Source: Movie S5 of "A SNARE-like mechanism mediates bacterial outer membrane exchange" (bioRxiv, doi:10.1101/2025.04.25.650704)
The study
The authors use quantitative and single-particle fluorescence microscopy to study outer membrane exchange, in which touching M. xanthus cells share outer membrane proteins and lipids. It requires the surface receptor TraA and its partner TraB.

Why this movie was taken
It is one of a set following individual cargo particles in living cells in contact. Two strains were mixed 1:1 on a 1.5% agar surface. One expresses SSOM-PAmCherry (magenta), a photoactivatable mCherry carrying a lipoprotein signal that places it in the outer membrane; this is the cargo. The other lacks native traA and expresses TraA-GFP (green) from the pilA promoter; green marks these cells and their receptor. Most PAmCherry was first activated with 2 s of 405-nm light. Both colours were then imaged simultaneously at 67 Hz (15 ms per frame), and the reporters photobleach within seconds. The movie is a single merged, cropped view, played at 7 frames/s, about 1/10 real speed. No clock or scale bar is visible in the first and last frames.

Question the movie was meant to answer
Where do individual magenta particles go over time, relative to the magenta and green cells and the contact between them?

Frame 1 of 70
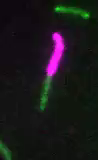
Two Myxococcus xanthus cells touch end to end, so the system here is a junction between two outer membranes. TraA receptors on neighbouring cells recognise each other by like-with-like binding and, with TraB, allow outer membrane lipids and lipoproteins to pass between cells; earlier work suggests the membranes transiently fuse. SSOM-PAmCherry is a lipoprotein cargo anchored in the donor's outer membrane, so it should reach the neighbour only if the two membranes exchange material. TraA-GFP marks the partner and is its only TraA; the donor presumably uses its native, unlabelled receptor.

At this moment the donor is packed with freshly activated cargo, its signal saturated from pole to pole, so no single particle can be resolved. Bleaching should thin this population until individual lipoproteins can be followed, to see whether they diffuse freely, stop at the contact or cross it. The touching partner carries patchy TraA-GFP and no obvious cargo along most of its length. The pale overlap at the junction could be a little transferred cargo, but donor glare or overlapping cell ends would look the same. A separate TraA-GFP cell nearby has receptor along its body and concentrated at both poles; without donor contact, it offers a useful comparison.

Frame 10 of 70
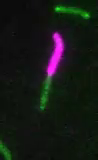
The donor's cargo signal shrinks a little without showing that cargo is lost or moving. Its saturated outline covers about 13% less area than at the start, and the pole away from the contact dims first. PAmCherry bleaching would do this, but cell-free agar loses about a fifth of its faint cargo-channel signal over the same frames, so part of the dimming is probably image-wide. That pole probably held less activated cargo or lay nearer the edge of saturation. A flow of cargo toward the junction would also dim it, but saturation along the rest of the cell hides any gain there.

About 0.14 s has passed, and a membrane lipoprotein would diffuse only a fraction of a micrometre in that time, so new spread through the partner is not expected yet. Cargo could also have crossed during the 2 s activation, or earlier if the cells already touched; the dark body of the partner argues against abundant transfer of that kind. The pale zone at the contact persists without advancing, so it still does not distinguish transfer from overlap or glare. Both cells hold position, and TraA-GFP keeps its patchy pattern in the partner and its polar concentrations in the separate cell, so the contact is stable over this interval.

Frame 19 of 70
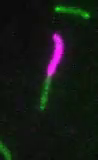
The donor's visible cargo keeps thinning, now at both poles. The pole away from the contact is the palest, the end touching the partner has also dimmed by roughly a tenth, and the middle of the cell stays brightest. Loss at both ends gives no sign that cargo is gathering at the contact. Bleaching of the thinner label near the poles is one explanation; gradual loss of faint edges in the video is another, since agar dims too. A faint waist near the contact and fine mottling toward the far pole are too close to compression noise to count as a membrane domain or as resolved lipoproteins.

No cargo particle appears along the partner's body, and the pale contact zone has not advanced. The dark partner continues to argue against abundant transfer before imaging, though sparse cargo could be missed. TraA-GFP remains patchy there, and neither cell moves.

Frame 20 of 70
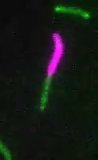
The cargo distribution in the donor has not visibly changed over this single 15 ms step. A lipid-anchored PAmCherry in the E. coli outer membrane diffuses at about 0.02 µm²/s (PMC7066135), and even at five times that rate a lipoprotein would move less than 0.1 µm in this time, below what the optics resolve. The slightly paler, differently mottled pole away from the contact is therefore better explained by bleaching plus frame-to-frame noise than by cargo leaving it.

The faint waist near the contact has mostly smoothed out, too quickly for a cell to reshape or a dense cargo population to rearrange, so it should not be read as a boundary that holds cargo back.

The partner still shows no distinct cargo particle along its body, and its patchy TraA-GFP and the pale contact zone are unchanged. Whether cargo crosses this junction remains open until the donor bleaches enough to resolve individual lipoproteins.

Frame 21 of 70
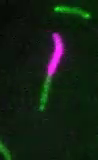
Neither the cargo nor the receptor visibly redistributed over this 15 ms step. The donor's outer membrane is still saturated with activated SSOM-PAmCherry up to the contact, and its edge there has not advanced. No distinct cargo particle appears along the partner.

TraA-GFP along the partner's body looks smoother than one frame ago, and its bright patches have changed position. Receptor clusters spread along a cell could not plausibly dissolve and re-form together this fast, so the fine patchiness I described earlier should not be read as stable TraA clusters; photon noise and compression explain it better. The receptor concentrations at both poles of the separate cell do persist from frame to frame, so they are probably real.

The pale contact zone has also changed in texture without lengthening. That is no larger than the flicker elsewhere, so it is not evidence of cargo entering the partner.

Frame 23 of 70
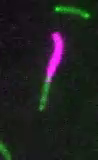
Extra cargo signal appears at the partner's near end, just beyond the donor's previous edge. Over these 30 ms it more than doubles there, far more than the rise elsewhere in the partner, so it is the first sign in this movie of cargo on the partner's side. The timing is not trustworthy, because the donor's outline and the empty agar brighten in the same 15 ms, as in a video refresh. If the donor is about 5 µm long, the new signal reaches roughly half a micrometre past its edge, too far for a lipoprotein population to diffuse in one frame. Cargo already there may have become visible, or this may be donor glare; persistence would favour real cargo.

SSOM-PAmCherry also looks broader and brighter along the whole donor, including the pole away from the contact, and its total is only about 6% below the start. Bleached molecules would not be replenished that fast, so most of the thinning so far was not bleaching.

The partner's far pole and a stretch of its body turn faintly pale too, but not brightly enough to call particles. TraA-GFP stays polar in the separate cell.

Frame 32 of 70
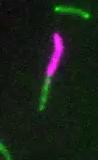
A small amount of cargo probably now sits at the partner's contact end, overlapping TraA-GFP. A compact pale spot sharpens there, about half a micrometre beyond the donor's saturated edge, and stays in place for roughly 90 ms as the donor's outline narrows slightly. Donor glare should shrink with the donor, so a separate spot with a greener gap behind it fits SSOM-PAmCherry at the junction better. The broader flanking signal I noted earlier did not last and was probably glare or video refresh.

The spot has not moved deeper into the partner, but free diffusion at about 0.1 µm²/s would carry a lipoprotein only about 0.2 µm in this time, so capture by the contact cannot yet be separated from ordinary slow movement. Nor can transfer be separated from a donor tip overlapping the partner. The spot's final dimming coincides with an image-wide texture change, so it is not evidence of bleaching or departure.

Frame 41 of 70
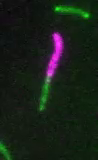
The activated cargo in the donor is becoming sparse enough to drop below saturation, most simply because PAmCherry keeps bleaching. Over these 135 ms the outline narrows and the half nearer the contact turns mottled, while the bent half farther away stays mostly solid. This undercuts my earlier suggestion that the contact pole held the most cargo, and it gives no sign of cargo piling up there. The mottles change too quickly to follow as individual lipoproteins.

The pale signal at the partner's contact end persists while the donor dims, which further favours real SSOM-PAmCherry over glare. It has stayed put for roughly 0.2 s, but a lipoprotein diffusing at 0.1 µm²/s would spread only about 0.3 µm, so trapping remains unproven, and an overlapping donor tip remains possible. No cargo is evident deeper in the partner. A brief dot on cell-free agar shows that short-lived spots need not be transferred cargo.

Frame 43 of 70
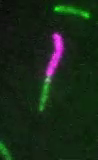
Cargo probably remains at the partner's contact end. The compact pale spot stands out more clearly over these 30 ms without moving deeper into the cell, and it is still narrower than the donor's end. Its brightening coincides with an image-wide refresh, so it does not show new lipoproteins arriving. The position is the more reliable evidence: it has held to within about 0.2 µm for roughly a quarter of a second. The paleness means that SSOM-PAmCherry and TraA-GFP overlap within optical resolution. That would fit cargo among receptors at the junction, but it does not show binding, and a donor tip lying over the partner remains possible.

The donor's half near the contact is still mottled and duller than the bent half, and the refresh does not restore it. That fits activated cargo there falling below saturation, most simply by bleaching, although the mottles still cannot be followed as single lipoproteins. No distinct cargo particle appears farther along the partner, so any transferred cargo has not visibly spread from the contact.

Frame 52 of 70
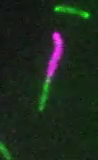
The cargo at the partner's contact end stays where it was. Over these 135 ms the pale spot remains at the junction, having now held for roughly 0.4 s. That does not yet mean it is trapped: a lipid-anchored PAmCherry in the E. coli outer membrane diffuses at about 0.02 µm²/s (PMC7066135), which would carry it only about 0.1 to 0.2 µm along the cell in this time. Even cargo crossing freely since activation might by now reach less than half a micrometre into the partner, which would be hard to tell from the spot itself. A donor tip over the partner would also stay put.

Farther along, the partner's body and far pole look faintly pale for about 0.1 s after an image-wide refresh and then fade, without a particle travelling between them and the contact.

The donor's half nearer the contact dulls over the last 75 ms or so, followed by its bend. PAmCherry bleaching is a possible cause, though earlier apparent losses reversed when the video refreshed. The contact spot also fades slightly, as bleaching there would predict. Because it fades with the donor, some contribution from donor glare remains possible.

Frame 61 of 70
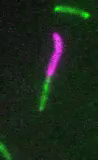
Some cargo probably still lies at the contact, but it no longer stands apart from the donor. For about the first 90 ms the pale spot stays at the partner's near end with a gap behind it. Then, in a single frame, it becomes a weaker, greener shoulder on the donor's edge as the whole image refreshes. Bleaching of a few PAmCherry molecules or a return of cargo into the donor would look like this. But the separate cell's poles, which touch no visible donor, lose a similar amount of paleness at the same instant, so the drop itself shows neither. No particle appears farther along the partner to suggest that cargo moved deeper.

The donor's dulled contact half partly recovers at the same refresh, so that dulling was not simply bleaching. Its outline is slightly slimmer and its label no longer saturates, yet it remains too densely labelled to resolve individual lipoproteins.

The partner's far pole looks faintly pale at both ends of the interval. Sparse cargo there is possible, but no particle is seen travelling to it, and noise in the TraA-GFP signal could look the same.

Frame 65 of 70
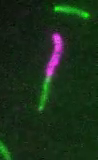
The donor shows no clear net loss of activated cargo over these 60 ms. A dim band opens at its bend within a single frame and narrows by the end, while its total signal does not fall. A real gap in a membrane-wide lipoprotein population could not open that fast by diffusion, and bleaching should not carve out one band, so video compression is the likelier cause. A remnant does survive an image-wide refresh in the last frame, so a locally thinner label cannot be excluded. Single lipoproteins still cannot be resolved.

A pale signal remains at the partner's contact end through the same refresh, so it is more than video carry-over. It stays beside the donor and does not advance, which fits cargo at the junction but also overlap of the donor tip.

The partner's far pole is still faintly pale, yet the separate cell, which touches no donor, also shows a pale patch near one pole. Paleness alone therefore cannot identify transferred cargo, and no particle is seen travelling along the partner.

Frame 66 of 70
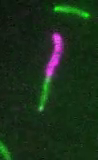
The partner's far pole changes locally, and a little cargo there is one possible reason. In this 15 ms step the faint paleness sharpens into a brighter, compact spot, while the rest of the partner and the contact signal barely change. The separate cell's pale patch does not brighten with it, so this looks more local than the earlier image-wide refreshes. TraA-GFP at the same point brightens by about a third in the same frame. A PAmCherry molecule blinking on would not raise the receptor signal, so the pole coming slightly into focus, or both colours being updated together in the compressed video, explains the step better than new cargo.

The spot cannot have just arrived from the junction. If the donor is about 5 µm long, the far pole is roughly 3.5 µm from the contact, and even fast membrane diffusion at 0.1 µm²/s would take about a minute to cover that. This pole has looked faintly pale in several earlier stretches, so any SSOM-PAmCherry here was probably delivered before imaging. One frame is not enough to decide; persistence would favour cargo.

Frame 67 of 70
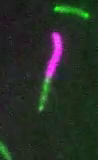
The partner may carry a little cargo away from the contact, but this 15 ms step does not establish it. The pale spot at its far pole persists, slightly weaker, through another image-wide refresh, which slightly favours a real source there. A second pale patch strengthens along the partner's body, roughly 1 µm short of that pole. A lipoprotein could cover less than 0.1 µm in one frame, so this patch is not cargo that has just left the pole or the junction. The same stretch, which is rich in TraA-GFP, also paled after the refreshes near 0.33 and 0.65 s and then faded each time. Receptor signal leaking into the cargo colour at a refresh is therefore the simpler explanation. The separate cell gains no paleness beyond the lift in the surrounding agar, so it neither supports nor excludes this.

At the contact, the pale signal stays beside the donor without advancing, still consistent with cargo at the junction or an overlapping donor tip. The dim band at the donor's bend has filled in almost completely, which fits compression better than lost cargo.

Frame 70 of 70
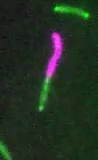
Cargo probably remains at the contact as the movie ends, but no lipoprotein is seen travelling into the partner. Over these 45 ms the pale signal stays beside the donor as a shoulder, fading slightly without advancing. Signal has been seen there, with one weaker spell, for about 0.7 s. At the roughly 0.02 µm²/s measured for a lipid-anchored PAmCherry in E. coli (PMC7066135), a free lipoprotein would spread less than 0.2 µm along the cell in that time, so staying near the contact needs no trapping. An overlapping donor tip would also fit.

The partner's far-pole spot also persists, now for about 60 ms, while the patch along its body softens. The separate cell's poles are brighter with TraA-GFP but much less pale, so receptor concentration alone explains the spot less well. Sparse cargo delivered before imaging is possible, though video carry-over could help preserve the spot.

The donor dulls slightly at its bend, as bleaching would predict, but similar losses reversed before. It stays too densely labelled to track single lipoproteins, so this movie cannot establish whether they move freely or become trapped.

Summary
Outer membrane exchange needs a contact where TraA receptors on two cells recognise each other and, with TraB, let membrane contents pass; earlier work supports transient fusion (PMC3721248). Here a donor densely loaded with activated SSOM-PAmCherry touches a TraA-GFP partner end to end, and the contact holds for the full 1.04 s. The donor's outline slims and rebounds with each major image refresh (0.33, 0.66 and 0.99 s), so most of that slimming is not biology. Compared refresh to refresh, its cargo signal falls by roughly 15–20%, probably as PAmCherry bleaches. The agar brightens in both colours over the movie, perhaps from display rescaling, so true bleaching may be greater. The donor never becomes sparse enough to show single lipoproteins.

A faint pale overlap lies at the contact from the start. Extra cargo signal appears on the partner's side at 0.33 s, forms its sharpest compact spot at 0.39–0.44 s, and stops standing apart from the donor at 0.87 s, leaving a shoulder to the end. A pale spot at the partner's far pole is clearest from 0.98 s, but that pole was already faintly pale around 0.32–0.44 and 0.66–0.75 s, so it is not a late arrival.

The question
Partly. Most visible cargo stays in the donor. The best candidate for an individual particle is the contact spot (frames 23–58), about 0.6 µm beyond the donor's edge if the donor is 5 µm long. It lies some 0.1–0.2 µm farther out in frames 31–38, comes back by about frame 43, and merges with the donor's edge at frame 59. That fits a particle crossing to the partner's end and then returning, in line with the known two-way nature of exchange (PMC6626042). It does not prove it: the appearance and the merging both coincide with image refreshes, the shift is near the noise, and glare or an overlapping donor tip could contribute. No particle travels along the partner. In a sister movie a lone particle is plainly visible inside a TraA-GFP cell away from its donor, so one that bright would probably have been noticed here. Staying near the junction does not show trapping, because lipid-anchored PAmCherry in E. coli diffuses slowly enough (about 0.02 µm²/s, PMC7066135) to move less than 0.2 µm along the cell in this time.

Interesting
1. The far-pole spot may be cargo retained after earlier exchange. Low confidence: TraA-GFP brightens there in the same frame, which cargo alone would not cause, although the separate cell's brighter poles are much less pale. Separate red-channel data and donors lacking TraA would test this: transferred cargo should disappear.

2. TraA-GFP is concentrated at both poles of the separate cell, yet the partner's contact end is not conspicuously brighter than its body. Earlier work with the same kind of reporter found it uniform on isolated cells and in foci at contacts where both cells have TraA (PMC6626042), so the pattern here is nearly the reverse. Exchange may not need a large receptor cluster, or this contact may be new or inactive. The pattern is fairly certain; its meaning is not. Imaging TraA-GFP before and after contact would help.

3. Paleness along the partner's body rises at each major refresh and fades between them, strongest where TraA-GFP is strong. It is therefore probably not diffuse transferred cargo. The uncompressed red channel, in touching and isolated partners, would settle it.

